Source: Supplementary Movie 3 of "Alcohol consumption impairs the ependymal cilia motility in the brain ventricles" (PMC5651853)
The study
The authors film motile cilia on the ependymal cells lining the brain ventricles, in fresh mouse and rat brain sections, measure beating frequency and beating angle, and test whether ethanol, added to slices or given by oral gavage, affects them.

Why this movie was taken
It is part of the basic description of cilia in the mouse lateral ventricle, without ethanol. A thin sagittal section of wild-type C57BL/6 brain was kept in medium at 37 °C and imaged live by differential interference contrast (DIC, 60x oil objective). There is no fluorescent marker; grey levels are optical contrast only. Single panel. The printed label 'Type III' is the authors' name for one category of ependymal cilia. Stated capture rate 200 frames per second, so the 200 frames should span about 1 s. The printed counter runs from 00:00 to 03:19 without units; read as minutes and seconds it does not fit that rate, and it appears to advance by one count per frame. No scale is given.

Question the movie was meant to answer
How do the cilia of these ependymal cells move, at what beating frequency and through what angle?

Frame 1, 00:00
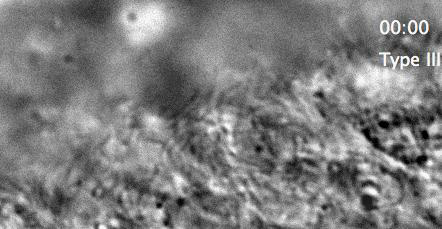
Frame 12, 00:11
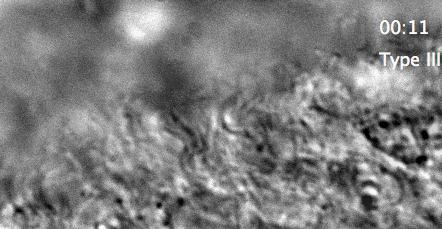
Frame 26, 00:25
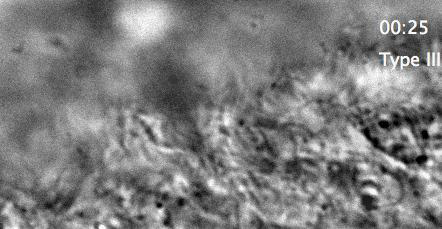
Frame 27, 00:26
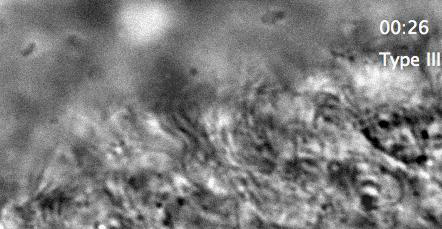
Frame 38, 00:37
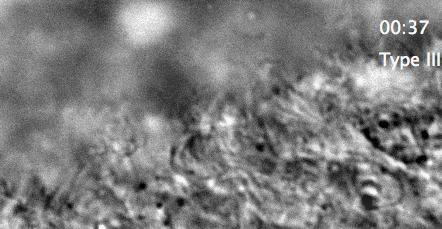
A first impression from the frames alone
A field labelled with one cilia type holds neighbouring tufts at several steady rates. The notes found postures returning every 7.8 counts in the central tuft, 5.2 in the next tuft and 4.3 in the lower one. At 200 frames per second these are about 26, 38 and 46 Hz, and each held through the movie. The label names one category (Type III, which the authors limit to 30 Hz), yet only the central tuft fits it. Medium and temperature are shared, so the difference probably lies in the cells or their load: cilium length, number per tuft, dynein make-up, or slice damage. If cell types are mixed this finely, regional averages would hide the mosaic. One caution is that shafts crossing a point twice per beat would double the apparent rate. The lower tuft would then beat near 23 Hz and fit Type III after all.

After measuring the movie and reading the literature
Neighbouring brain-cilia tufts beat at different rates
In a one-second film of the mouse brain ventricle wall labelled as a single slow cilia type, three neighbouring tufts each beat at their own rate, about 26, 36-39 and 45-48 times per second, and only one of the three is as slow as the label says.

Untested first: no shaft was traced through whole beats, beat angle was not measured, cell borders are invisible, and cause cannot be reached in a one-second film.

What is seen: the film is the published example of Type III cilia, said to beat at no more than 30 Hz. Of three named neighbouring tufts, one fits. The central tuft beats at 25.8 Hz, the tuft to its left at 36-39 and the lower-left one at 45-48. All three peaks stand 6-7 times above the median, against at most 2 in frame-shuffled copies. In a block count, 5 of 31 moving blocks with a significant peak lie below 30 Hz, all in the central tuft; blocks are not cells, and a few fast ones are harmonics.

Doubling was the main worry. A tuft-wide spectrum keeps the true rate even where single points show twice it; simulated shafts and the central tuft confirm that. The two fast tufts have nothing at half their rate. Depth overlap was the second. When only fine, in-focus detail is kept, all three tufts keep their peaks, though blurred cilia at other depths do add patches in the upper left, and the mid-left signal fails this test. Vibration of the whole field is excluded by locality.

Against a tidy mosaic: the left tuft slows during the second, left and lower tufts show two close peaks, and the region right of centre mixes 26 and 44 Hz. 'Steady' holds for two of three tufts.

Other films: one of four repeats it. Movie 6, Type III after ethanol, has 10 blocks below 30 Hz, 18 at 30-60 and 5 above, though its 57 and 21 Hz patches carry some half-rate power. Movie 7, rat Type I, is uniform: 98 of 101 blocks above 60 Hz. Movie 2 shows mainly 22 Hz tissue motion, and Movie 1 gives too few peaks.

The paper counts by eye, gives each video one type, plots one dot per experiment and maps types to regions. It shows no spread within a field.

Frequency patches are known in zebrafish nose and brain, and a mouse lateral ventricle preprint mentions varying rates across fields. So this is a new case of a known kind. What remains new is narrow: the scheme's own Type III example contains tufts outside its rate limit. Whether cell identity, cilium number, load or slice damage sets the rates is open.

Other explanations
(1) Two crossings per beat double the rate: no half-rate power in left or lower tuft, with controls that would show it. Direct tracing of one shaft through whole beats was not achieved. Probability 0.03. (2) Overlap of cilia at another depth: real in the blurred upper left (26, 36, 46-48 Hz) and possible for mid-left, which fails the focus test; the three named tufts pass it. Being in focus does not prove a common wall. Probability that it explains all three: 0.05. (3) Camera, stage or mains vibration: would be field-wide; patches are local and other tissue shows only weak peaks. Below 0.02. (4) Beat rate above 100 Hz folded down: would need about 154-174 Hz, implausible from established knowledge; harmonics do fold (116 to 84 Hz). (5) Slice damage or uneven load setting rates in otherwise equal cells: not excluded, about 0.4 as a contributor; cannot be tested in a 1 s film.

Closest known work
Nearest: PMC9940908 (opened by passages), zebrafish nose and adult tela choroidea: beat frequency heterogeneous, in stable patches, an individual cell's rate matching its patch. Same: local patches of different rate. Differs: zebrafish, no type scheme. PMC11870595 (opened by passages), mouse lateral ventricle preprint: coordinated motion 'albeit with varying CBF across the field', normalised heat maps. Same tissue; differs: no per-tuft rates in Hz or test of types in the passages read; its figures were not viewed. PMC9178357 (passages): mouse airway and third-ventricle cilia, 3-52 Hz across temperatures. PMC2791093 (passages): mouse lateral ventricle mean 11.4 Hz. PMC9315228 (passages): review repeating the three types. PMC3555703, PMC3607980, PMC3626944: abstracts only. Left as new: only that this published Type III example contains tufts outside its own rate limit.

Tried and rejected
A 2:3 lock between central (25.8) and left (38.7) tufts: exact over the whole film, but the ratio wanders between windows, dropped. 84 Hz tissue signal as a separate rate: fits the folded second harmonic of 58 Hz; the 87 Hz blocks in Movie 6 likewise fit 56.6 Hz. Movie 6 as clean support at every patch: not kept, since the 56.6 Hz patch has some half-rate power (2.6 x median), the 21 Hz patch more (4.3), and 2 blocks were halved. An inference about the ethanol effect from Movie 6: dropped, since I did not compare the same area before and after. Movie 2's 22 Hz, below its label: mostly tissue tremor, not pressed. Not done: beat angle, single-shaft tracing, cell borders, more control fields.

